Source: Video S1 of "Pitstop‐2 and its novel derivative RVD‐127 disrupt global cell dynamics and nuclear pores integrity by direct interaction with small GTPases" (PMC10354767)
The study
Pitstop-2 was introduced as an inhibitor of clathrin-mediated endocytosis. The authors look for other targets of it and of a fluorescent derivative, and test what the compounds do in cultured EA.hy926 human endothelial cells.

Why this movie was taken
It is the recording of a living endothelial cell before Pitstop-2 is added, to compare with a second movie made on exposure to the drug. One caption in the paper is ambiguous about the numbering, so the untreated condition is likely but not certain. Imaging is by fast-tapping atomic force microscopy: a probe scans the cell surface, with no fluorescent marker. The brown-to-gold colours are a display scale; which probe signal they show is not stated. The authors use such images to follow lamellipodia and the cortical actin network; neither is labelled in the frames. Single panel, two images per minute, 15 frames, no printed clock or scale bar.

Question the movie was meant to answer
How do the cell's edge and the cortical network behave over several minutes without the drug?

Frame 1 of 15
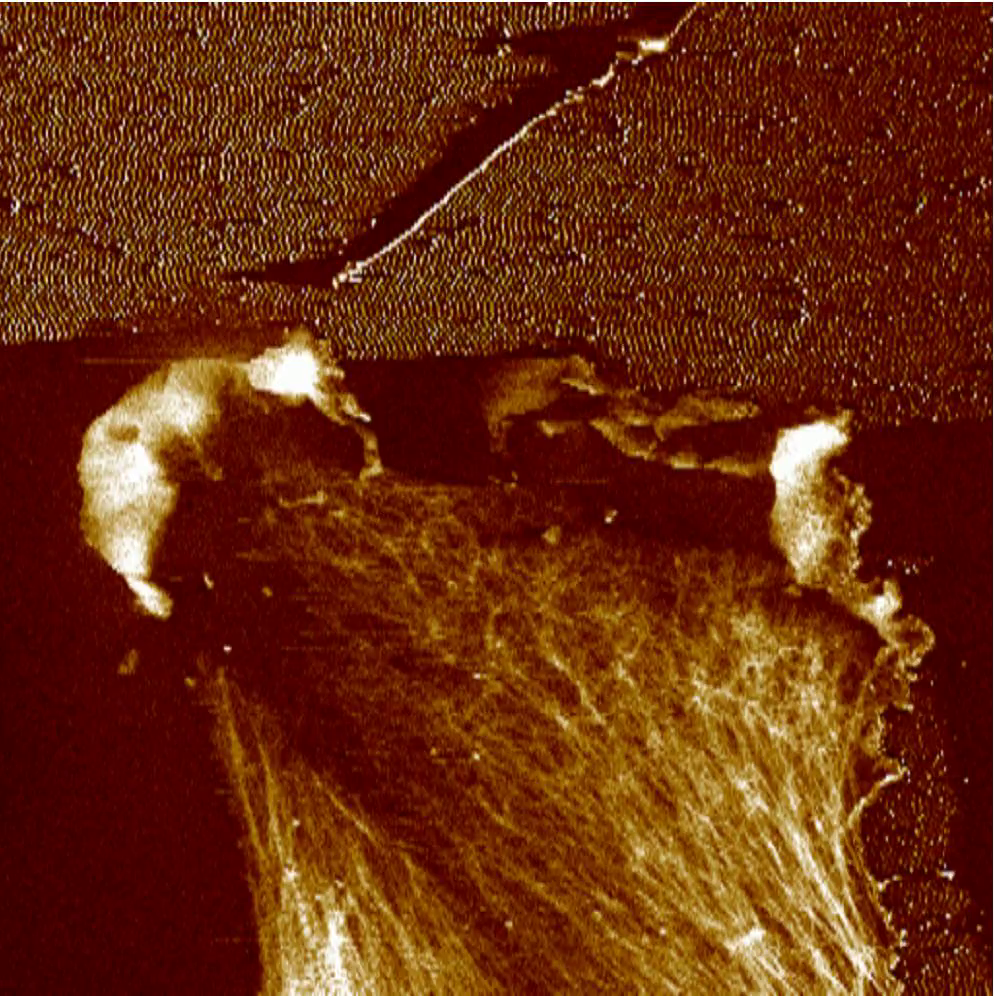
The front of a spread EA.hy926 endothelial cell faces open substrate, with the rest of the cell lying beyond the field. In such a cell, Arp2/3-branched actin pushes a thin lamellipodium forward while adhesions hold it down. Behind it, myosin II tensions a cortical meshwork and bundles that transmit force to the substrate. Where protrusion outruns adhesion, the edge lifts and folds back as a ruffle. Clathrin pits, Pitstop-2's intended target, sit in the membrane over this cortex. This recording, probably untreated, should show how much edge and cortex remodel on their own, so that any change under the drug can be judged.

At this moment the leading edge is uneven. Two broad, strongly contrasting lobes occupy the front corners, one of them crescent-shaped, and are probably lamellipodia or ruffles; a thin, ragged margin links them across the front. Behind it, the cortex forms an irregular mesh that gives way to long, aligned bundles converging along both flanks toward the cell body, as expected of a polarized cell under tension. A thin strand beyond the front may be a retraction fibre or a neighbour's process. It has a smooth dark band on one side only, probably a shadow where the fast probe loses the surface, so the similar dark ground outside the strand-side flank may hide that flank's true margin. Bright need not mean tall, and one frame cannot separate advance from withdrawal.

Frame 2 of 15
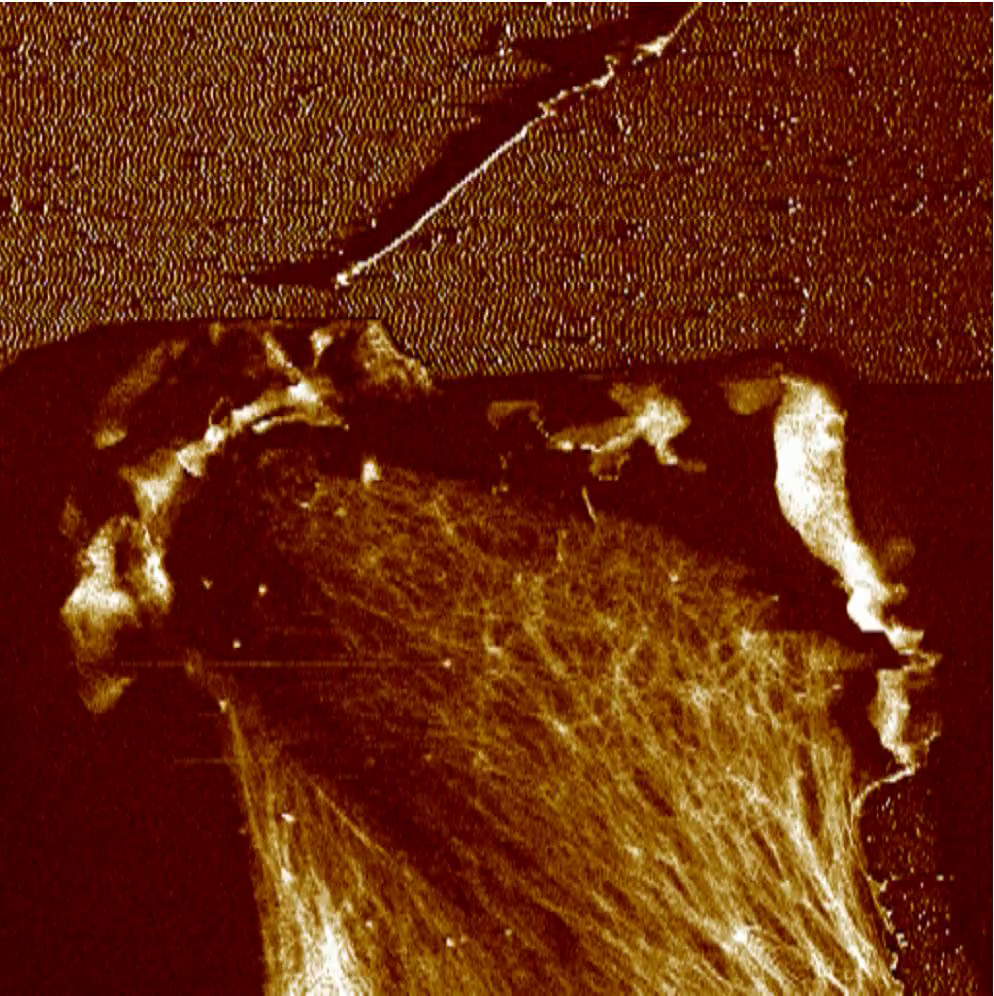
The front edge is rebuilding its raised folds within about half a minute, while the tension-bearing bundles behind stay put. The broad crescent at one corner has broken into a narrower, segmented arc lying closer to the cell body, with new faint patches outside it, some farther forward than before. This fits a ruffle folding rearward as fresh protrusion forms ahead, and it favours ruffle over stable lamellipodium in the earlier note. At the other corner the lobe has lengthened forward and along the flank, while the ragged margin between them has gathered into a compact patch.

Rapid Arp2/3-driven assembly and disassembly, with weak adhesion under the folds, probably drives this, although the probe could also push soft folds. The cortical mesh has changed in fine detail, but its overall layout and converging bundles persist, as expected if myosin-loaded, anchored actin turns over more slowly. The strand beyond the front barely changes.

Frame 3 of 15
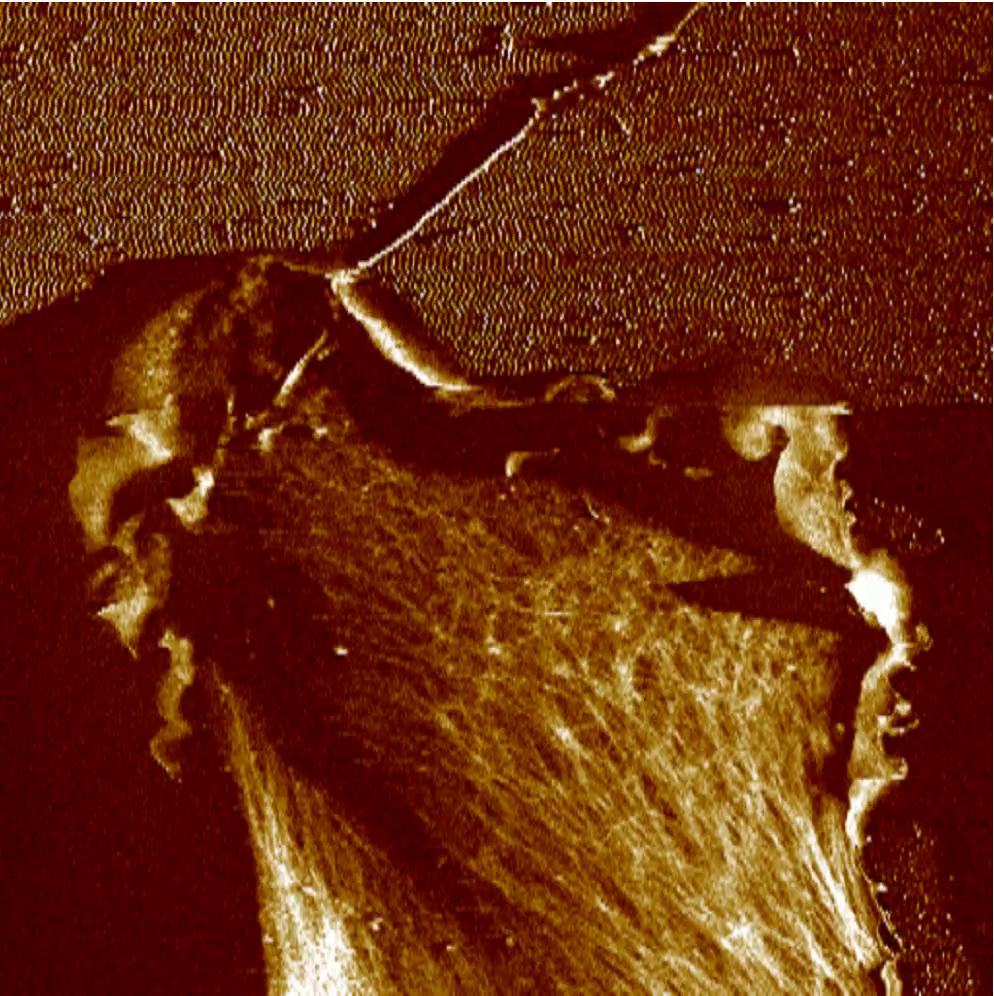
The cell is advancing at the corner nearest the strand, and its margin has now reached the strand's near end. The strand itself has hardly moved, so it is probably anchored to the substrate. From that contact a sharp concave rim runs back along the front, a shape expected of an edge held at fixed points and drawn in by membrane and cortical tension, though it could also be a lifted fold.

Behind the new margin, most of the segmented ruffle has gone, leaving fragments, while broader, smoother sheets lie outside it. This supports renewed protrusion ahead of collapsing folds, presumably by branched actin assembling at the membrane. Elsewhere the front does not advance: its compact patch has dispersed, and the opposite lobe has thinned with its strongest fold now on the flank, so protrusion is local.

The flank bundles persist. A wedge-shaped gap interrupts the mesh beside that fold; it opens from the brightest part of the fold on the same side as the strand's dark band, so probe shadow is more likely than cortical loss.

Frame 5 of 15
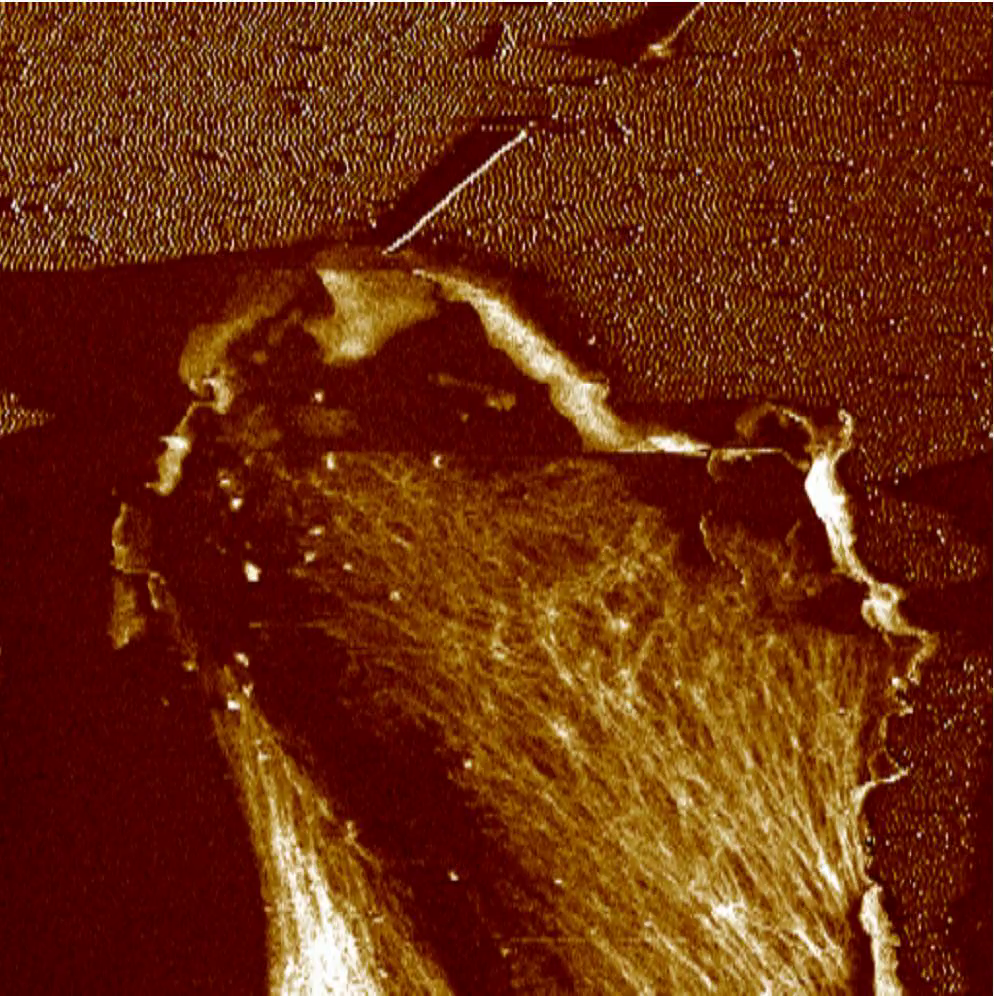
The cell is now advancing along much of the front. The hollow beside the strand filled from the strand side, first with broken folds, then with a continuous raised band, so that margin bulges outward within a minute. The earlier concave rim was therefore a transient edge shape. Branched actin assembly probably drives this, with the thick band marking membrane that has lifted or piled up behind new protrusion. The strand's near end disappears as the margin moves over it, and its beaded far stretch is mostly lost, perhaps by breakage or probe contact.

Both corners change differently: the strand-side lobe shrinks inward into fragments, while the opposite lobe narrows into a compact ridge, consistent with folds collapsing.

Mesh fills much of the wedge gap. Restored probe tracking is likelier than fast cortical repair, since a straight scan-line boundary now cuts across the front of the mesh. The flank bundles persist, but the strand-side bundle loses the fibres that fanned from it toward the central mesh, leaving a dark zone between them. The cortex may be drawing into separate tracts, or the probe may be losing the surface beside the taller mesh.

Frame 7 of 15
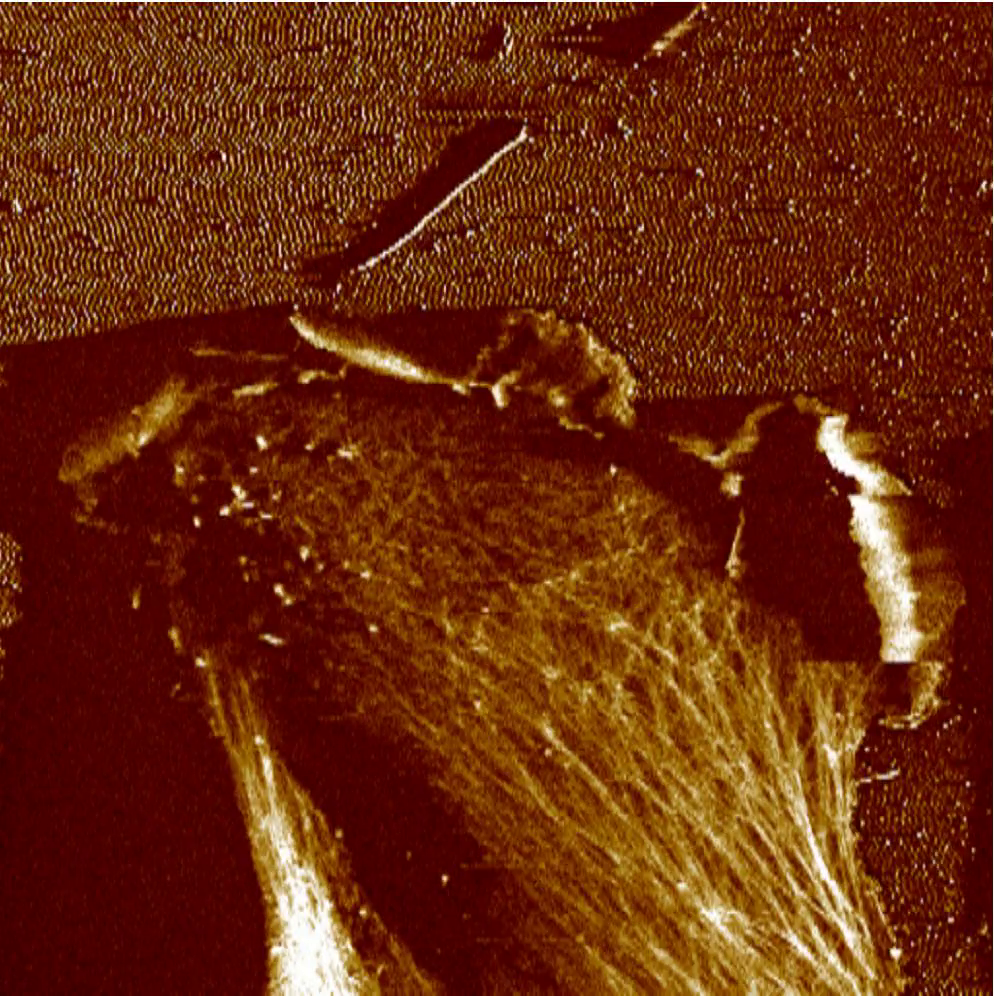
The cell now gives up its front at the strand-side corner and protrudes sideways instead. The front's raised folds first broke up and slid rearward, and within a minute the margin there had withdrawn behind its earlier position, so the advance described last time was short-lived. The strand's near end reappears where it lay before the margin covered it, and its far end stays put, so the retreating membrane uncovered an anchored fibre and did not draw out a new one. Weak adhesion under the new sheet, plus cortical tension, would explain the loss.

The opposite flank then gains ground: a thin outer rim widens into a sheet outside a thickened ridge, probably Arp2/3-driven protrusion. Raised folds on the strand-side flank also reach farther outward, more modestly.

Mesh now reaches closer to the front where folds have cleared. Beside the ridge it vanishes, but both mesh and ridge change at the same straight scan line, favouring a tracking fault over cortical loss. The anchored bundles keep their course and look more distinct, though contrast alone could do that.

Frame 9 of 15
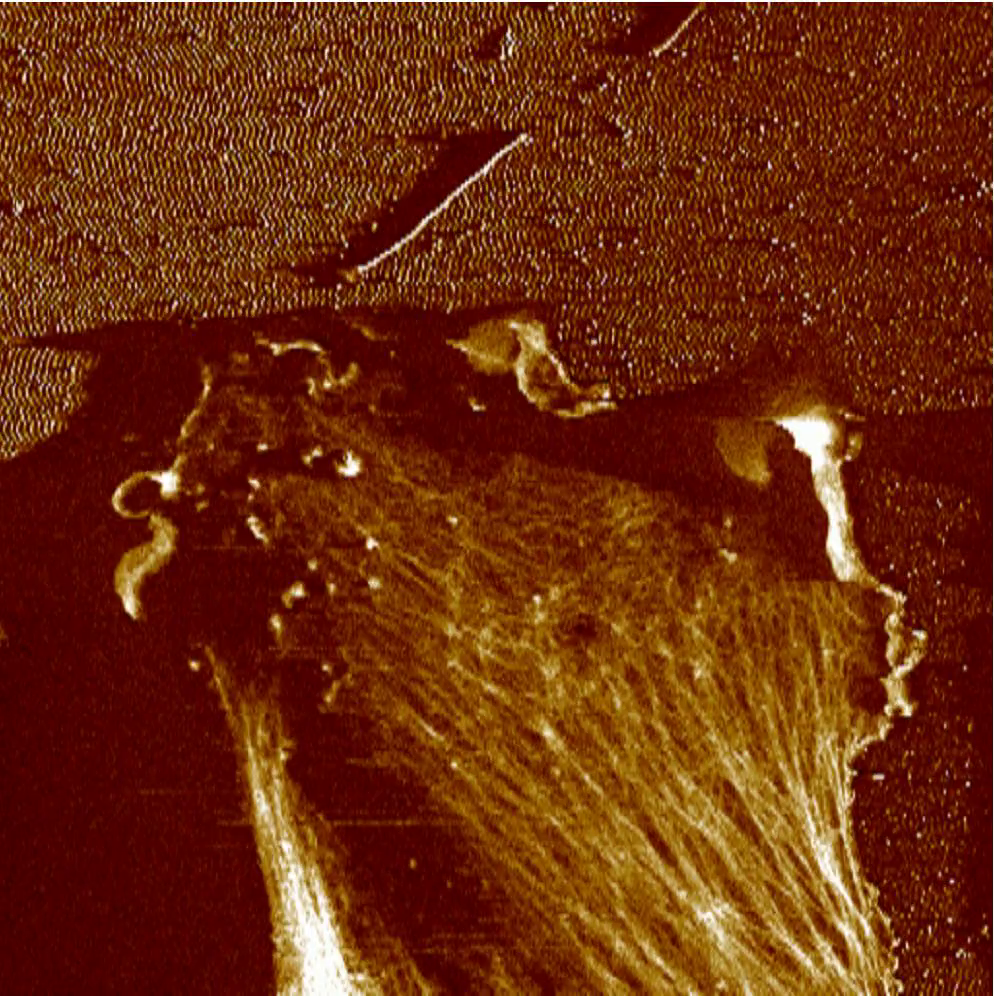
The cell is taking back the lateral gains it made a minute ago, so protrusion on both flanks was short-lived. On the flank away from the strand, the sheet outside the ridge is lost first. The ridge then narrows and shortens, leaving a thin scalloped rim closer to the bundles. On the strand-side flank, the broad fold reaches slightly farther out as it slides rearward and breaks up, then within half a minute curls inward as a loop with a tail. Probably branched actin disassembles and flows rearward faster than weak adhesions can hold the new membrane. The mid-front lobe collapses to a narrower fold but holds its position, so retraction is not uniform.

The mesh reappears beside the shortened ridge, and its straight boundary moves with the ridge's end. This strengthens the earlier reading of a tracking fault. Fine mesh also shows farther toward the strand-side front where folds have cleared, through uncovering or new assembly. A small dark spot in the central mesh may be a local opening, but needs confirming. The bundles hold their course.

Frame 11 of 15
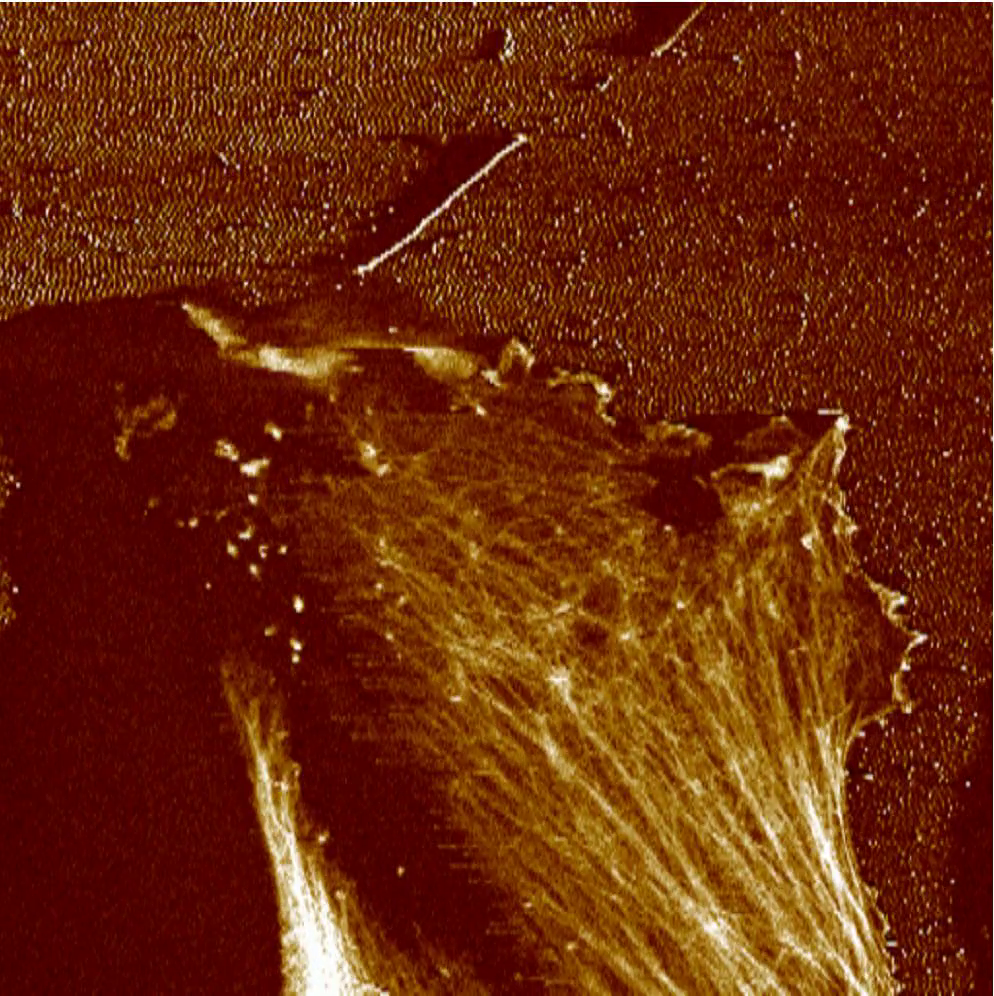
The front is swapping one large fold for another. On the flank away from the strand, the thick ridge collapses within half a minute to a thin rim and a rounded knob behind the corner, and the knob then shrinks to a short fragment. Meanwhile a broad band of folds builds along the strand-side front, replacing the mid-front lobe, while the loop and tail on that flank fade. New branched actin probably feeds this band as old ruffles disassemble.

With the ridge gone, mesh and fibres extend to a pointed corner, probably held by adhesion. Their appearance within a minute favours uncovering over new assembly, and the remaining gap lies on the scan lines beside the folds, so much of it is probably probe shadow.

The dark spot in the central mesh persists, with a second, fainter one just ahead, supporting real local openings in the cortex. What makes them is unknown. The central mesh now moves rearward as one sheet, by about 1% of the field's height in a minute while the strand stays still, as expected of myosin-driven cortical flow. The flank bundles keep their direction but edge toward each other.

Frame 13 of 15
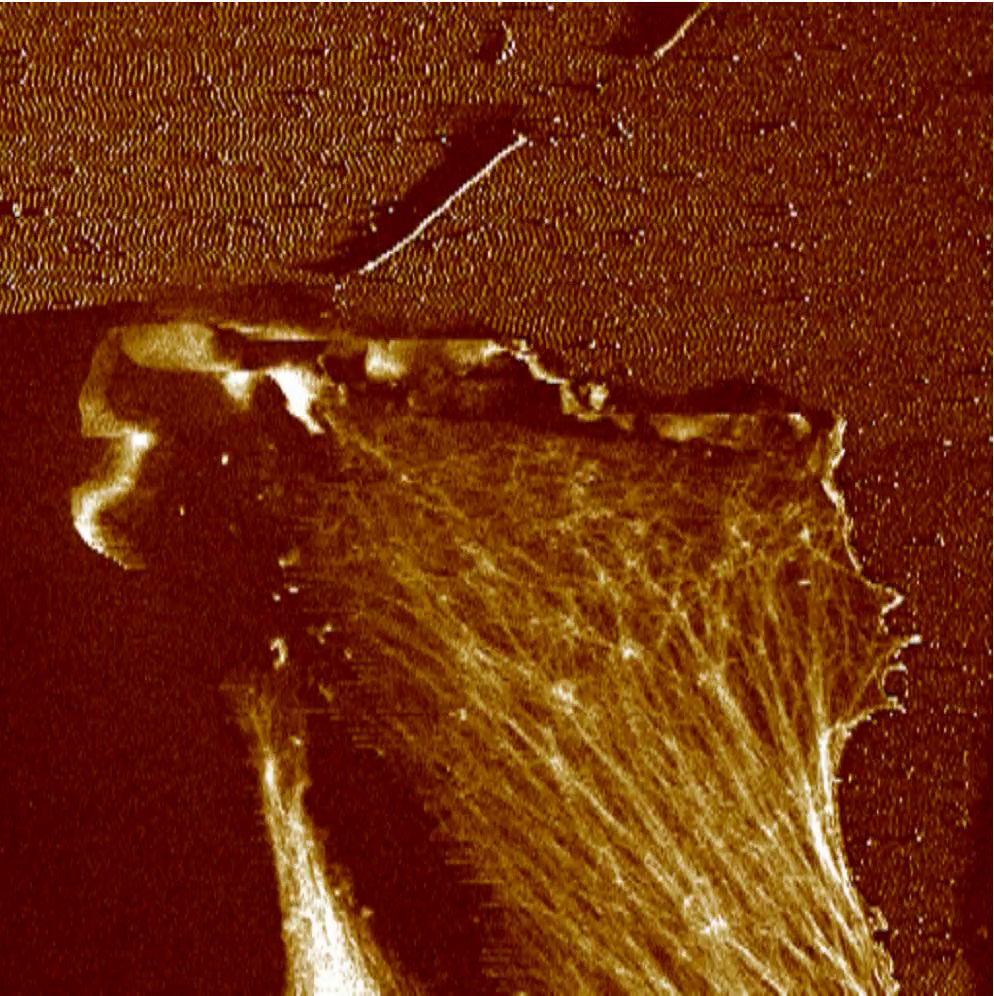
The cell is building new protrusions on the strand-side flank while its front stays nearly in place. The fold band first thickens mid-front into one large raised sheet, which within half a minute breaks into bright remnants. A broad sheet then occupies the strand-side corner, and the faint loop, after enlarging, gives way to a bold S-shaped fold down that flank. Branched actin probably keeps assembling there with too little adhesion to flatten the folds. The small fragments behind thin out, and those left lie nearer the flank bundle, consistent with rearward flow, though none can be followed individually.

On the opposite flank, the margin hollows between points that hold position, with fine fibres running to them, as expected of cortical tension pulling against adhesions.

The central mesh keeps sliding rearward, a little more than 1% of the field's height in this minute. Its dark spots are no longer distinct and mesh spans their place, so any openings there were short-lived and probably closed by cortical remodelling. The gap near the old ridge also fills, fitting probe shadow. The bundles persist, drawn slightly closer together by the same contraction or flow.

